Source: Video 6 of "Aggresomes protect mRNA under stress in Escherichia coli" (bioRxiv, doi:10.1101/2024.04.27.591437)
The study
The authors use live-cell imaging, polymer modelling and RNA sequencing to study how mRNA behaves in E. coli under stresses that deplete ATP. Aggresomes are membraneless, protein-rich droplets already known to form in such conditions.

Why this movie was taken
It belongs to a set of time-lapses (Videos 5-8) following one tagged transcript each in live cells under sodium arsenite (2 mM in the figure legend; the imaging methods give 20 mM). By the order in the text this one should be nlpE mRNA, but the file carries no label, so the transcript is inferred. Magenta: HslU-mCherry, expressed from the chromosome, the aggresome marker protein. Cyan: mRNA carrying eight Pepper aptamers, made visible by the dye HBC530. White or pale areas: both signals overlap. Single panel, one cell; the yellow dashed line marks the cell body. Structured illumination microscopy is stated for this series. There are 7 frames; no clock or scale bar is printed, and the frame interval is not given for this file.

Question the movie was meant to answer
How are the tagged mRNA and HslU distributed in the cell during arsenite exposure, and how do the two distributions relate over time?

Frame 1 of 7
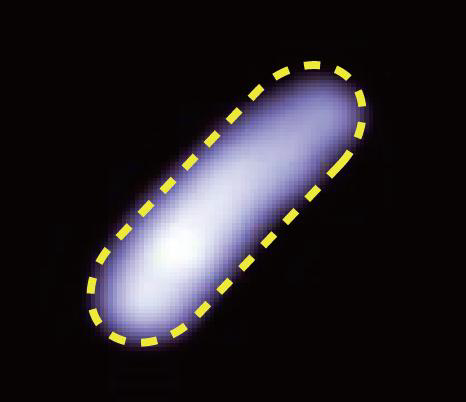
This is a single E. coli cell, a rod of cytoplasm in which ribosomes normally translate mRNAs and RNases destroy most of them within minutes. HslU is the ATPase that unfolds substrates for the HslV protease, and here its mCherry fusion marks aggresomes. The second signal comes from HBC530 bound to Pepper aptamers on one transcript, probably nlpE, which encodes an outer-membrane lipoprotein that signals envelope stress. Arsenite attacks thiols, including the lipoamide cofactors of central metabolism, so ATP should fall. In other work, ATP depletion lets proteins condense into aggresomes; the experiment asks whether this mRNA enters them, stays out or remains dispersed.

At this first time point the cell has no distinct aggresome: HslU and the tagged RNA both spread through the cytoplasm, overlapping nearly everywhere. That overlap shows only that they share the same compartment, not that they bind each other. Both are unevenly distributed, with a broad joint maximum inside one half of the cell, about a third of the way from its pole, fading toward the other pole. This could be an early, unresolved condensation, but a tilted cell or thicker cytoplasm in focus would look similar. Free dye or aptamer fragments could also contribute to the diffuse RNA signal.

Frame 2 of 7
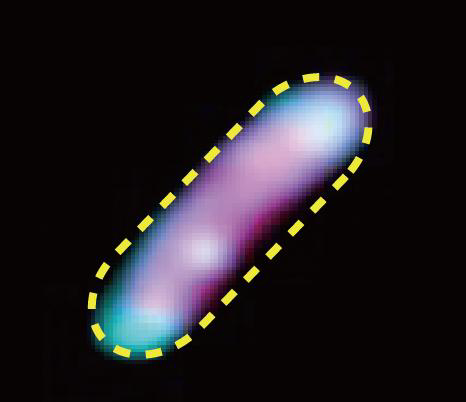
The tagged mRNA and HslU have begun to separate: RNA is now enriched at both poles, while HslU dominates most of the cell body between them. One pole is strongly RNA-rich with little HslU; the opposite, previously dim pole holds a bright RNA-rich patch that still contains HslU. A change in tilt or focus alone should not separate the markers this way. The opposing RNA and HslU fringes along the two flanks, however, probably reflect cell movement or channel misalignment.

The nucleoid probably contributes, since in other E. coli work large protein aggregates diffuse passively but are confined to nucleoid-free polar space (PMC3636022), but DNA is unlabelled here. A small, compact RNA focus has also appeared in the half that held the earlier broad maximum. RNA there is about one and a half times its level just outside, while HslU is no higher than around it, so the two overlap only because HslU fills the cell body. This is local RNA clustering, perhaps several transcripts held together or a site of synthesis, and not evidence of a nascent aggresome.

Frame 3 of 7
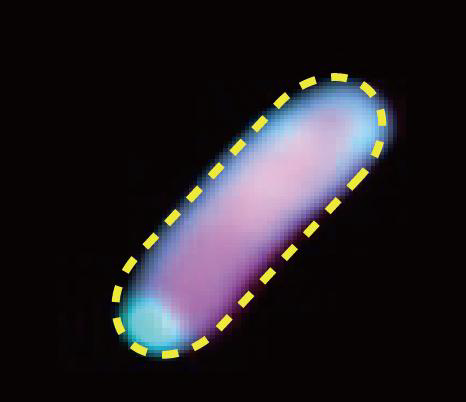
The tagged mRNA is holding a compact cluster at one pole while spreading out at the other. The RNA-rich pole seen earlier now has a rounder, better-defined RNA body with comparatively little HslU, so this RNA can concentrate without a matching HslU focus. Nucleoid exclusion probably helps hold it there, though RNA-RNA or RNA-protein contacts could also make it compact.

At the opposite pole, the mixed patch has given way to an RNA-rich rim around an HslU-rich interior. RNA may be displaced from the cell core, or held near the membrane if ribosomes are still making the lipoprotein's secretion signal. The rim's extension around the pole is hard to explain by a simple channel shift, but its stronger side may still include misalignment.

The small RNA focus in the cell body is gone, so that cluster was transient, or has dissolved, moved or left focus, unlike the polar one. HslU remains mostly dispersed along the cell body, so no stable aggresome is evident yet.

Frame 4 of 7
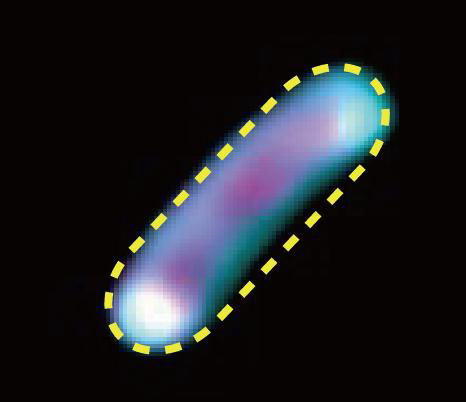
HslU has now condensed at the pole that already held the RNA cluster, making a compact body rich in both and the first convincing aggresome candidate in this cell. HslU has become weaker along much of the cell body, as expected if dispersed protein is drawn into a condensate, though bleaching or rescaled contrast could also dim it. RNA was concentrated here before HslU, so it may have seeded or joined the condensate; equally, both may simply collect in the same nucleoid-poor space.

At the opposite pole, the RNA rim has become a broad cap with some HslU inside, which weakens my membrane-tethering idea and favours polar accumulation. Between the poles the two now look complementary: HslU-rich patches at mid-cell and beside the new body sit where RNA dips to roughly half its level in the nearby cytoplasm. HslU there is gathering without recruiting RNA, or RNA is excluded from those places. HslU has drawn back into a bent strip along the axis, leaving RNA outside it on both flanks. A simple channel shift would favour only one flank, so misalignment cannot be the whole cause, although a brighter RNA display could widen its outline.

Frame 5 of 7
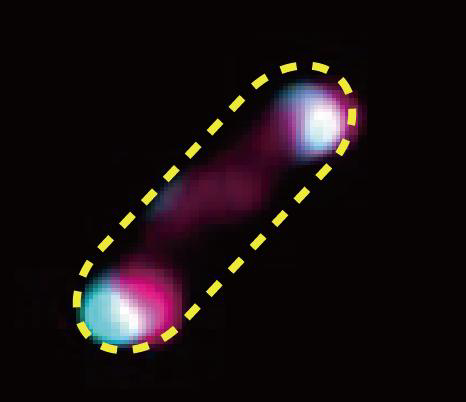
The cell now shows most visible HslU and tagged mRNA in two polar bodies, one at each end, with little RNA signal between them. Aggresome formation has thus spread to the second pole, where HslU has risen inside the loose RNA cap and the cap has tightened into a compact body rich in both. The clearing is harder to read. Visible RNA has dropped by about 70%, yet the brightest RNA area at each pole has shrunk rather than grown, and the edges of the bodies have become abruptly steeper. Narrower display contrast therefore probably removes much of the faint cytoplasmic RNA; capture by the saturated polar bodies or destruction by RNases may add to it, but neither is shown. HslU persists faintly along the cell axis, so its condensation is incomplete; the mid-cell patch has faded rather than matured.

At the first pole, RNA and HslU now lie side by side, with RNA toward the pole and flank, HslU toward the cell interior, and overlap between. My earlier single mixed body may therefore have been two touching domains. HslU is offset the same way at the other pole's outer edge, so channel misalignment or movement explains part of this, but the smaller offset there leaves room for real partial demixing.

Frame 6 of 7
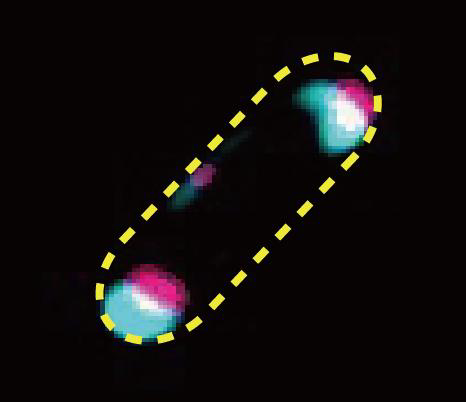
The cell has now lost nearly all visible HslU from its central axis, leaving it almost entirely in the two polar bodies with the tagged RNA. Capture of the last dispersed protein by existing aggresomes as ATP stays low would give this pattern, but the HslU bodies have become smaller rather than larger and visible HslU has roughly halved. Compaction could shrink them, yet bleaching or a higher display threshold is at least as likely to have removed so faint a signal. Both bodies persist. The RNA occupies a broader region than HslU at each, with a lobe along one flank of the second pole, so some RNA may surround the HslU-rich part rather than mix fully with it.

HslU is now offset from RNA in the same direction and by similar amounts at both poles, about a seventh to a fifth of the cell width, and in a weak pair of spots at the mid-cell flank. That weakens my demixing suggestion: channel misalignment or cell movement probably explains most of the side-by-side pattern. The RNA member of the mid-cell pair was already faintly present at this site; a discrete HslU spot beside it is what is new. The pair may be one small joint cluster, too faint to call an aggresome.

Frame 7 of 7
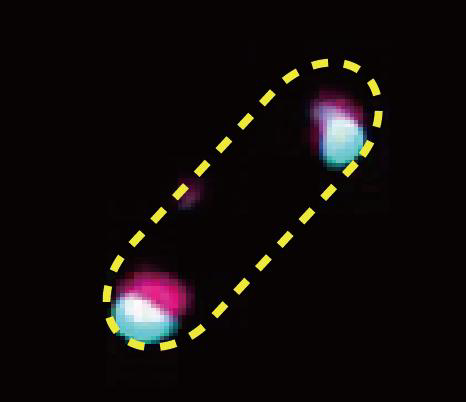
The cell is holding its HslU and tagged RNA in the same two polar bodies, and no new body has formed. At the second pole the RNA has become more compact and its lobe along the flank has shrunk to a small tip, as expected if loose RNA was drawn in or the condensate relaxed toward a rounder shape. But visible RNA has fallen by about 30%, with smaller RNA bodies at both poles, so RNA loss, bleaching or display contrast could trim the lobe as well. This body also lies closer to the opposite flank than before, so it has moved, or the cell has rolled. HslU now extends along the inner flank beyond the RNA, which weakens my idea that RNA surrounds an HslU-rich part.

HslU is displaced from RNA in a broadly similar direction at both poles, again favouring movement or misalignment over fixed internal layers. The mid-cell spot has faded and lost most of its RNA partner, so it has not matured into an aggresome.

Across the movie, RNA enriched at the poles before HslU condensed there, and both persisted together. This supports association of the transcript with aggresomes, but cannot show whether RNA seeds them, enters them or merely shares the polar space.

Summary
Arsenite should lower ATP in this E. coli cell, a condition that in other work drives proteins to condense into aggresomes. No interval is given, so times are frame numbers. In frame 1, HslU and the tagged mRNA (probably nlpE) spread together through the cytoplasm with no distinct aggresome. By frame 2, RNA was enriched at both poles, with a transient RNA focus in the cell body that HslU did not share. By frame 3 RNA formed a compact, HslU-poor body at one pole and a rim at the other, while HslU filled the cell body. In frame 4, HslU condensed at the pole holding the RNA body, and elsewhere its patches sat where RNA dipped. In frame 5 the second pole followed, and RNA between the poles largely disappeared. In frames 6 and 7 nearly all visible signal lay in two persistent polar bodies. Nucleoid-poor polar space and capture by condensates probably help gather the molecules, but the clearing does not prove it: visible RNA fell about 70% between frames 4 and 5 while the polar bodies shrank and their edges sharpened. Narrower display contrast probably exaggerates the clearing; RNA decay and bleaching could add. DNA is unlabelled, so nucleoid exclusion remains an inference.

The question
Partly answered. The two distributions went from shared and diffuse (frame 1), to different (frames 2–3, RNA polar and HslU along the cell body), to shared polar bodies (frames 4–7). This supports association of the transcript with aggresomes during arsenite exposure. Overlap within each body was incomplete in frames 5–7, and HslU was shifted relative to RNA in a similar direction at both poles, so misalignment or movement prevents a firm reading of mixing versus contact. In Videos 9 and 10 of the same paper, transcripts described as non-recruited stay spread along the cell for all ten frames under arsenite. That argues against polar foci being a general effect of dye, aptamer or nucleoid exclusion on every RNA, but those files show no HslU and give no interval. Specific recruitment is therefore favoured, not separated from independent collection at the poles. This is one cell, and the transcript's identity is inferred.

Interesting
1. RNA became polar before HslU condensed. RNA may seed aggresomes, or large RNA complexes may simply be excluded from the nucleoid first. I am fairly sure of the order in this cell, but unsure of the cause. The order looks similar in Videos 5 and 8, whereas in Video 7 both signals are already polar by frame 2, so it may depend on the transcript or the sampling. Label DNA, image many cells at known intervals, and compare an aptamer-only RNA and cells with transcription blocked beforehand.

2. The poles matured one after the other: HslU condensed at one by frame 4 and at the other by frame 5. The old pole might carry older aggregates that nucleate condensation; in other work aggregates accumulate there (PMC3636022). The order is moderately sure; pole age is a guess. Track pole age through divisions before adding arsenite.

3. Clusters away from the poles did not last: an RNA focus (frame 2), RNA-poor HslU patches (frame 4), and a weak mid-cell cluster whose RNA is visible from frame 5 and HslU spot from frame 6. Small clusters may dissolve, or lose material to larger polar ones by coarsening. Confidence is low, since focus and contrast could explain fading. Take rapid three-dimensional stacks with fixed contrast, and bleach one pole to test exchange.

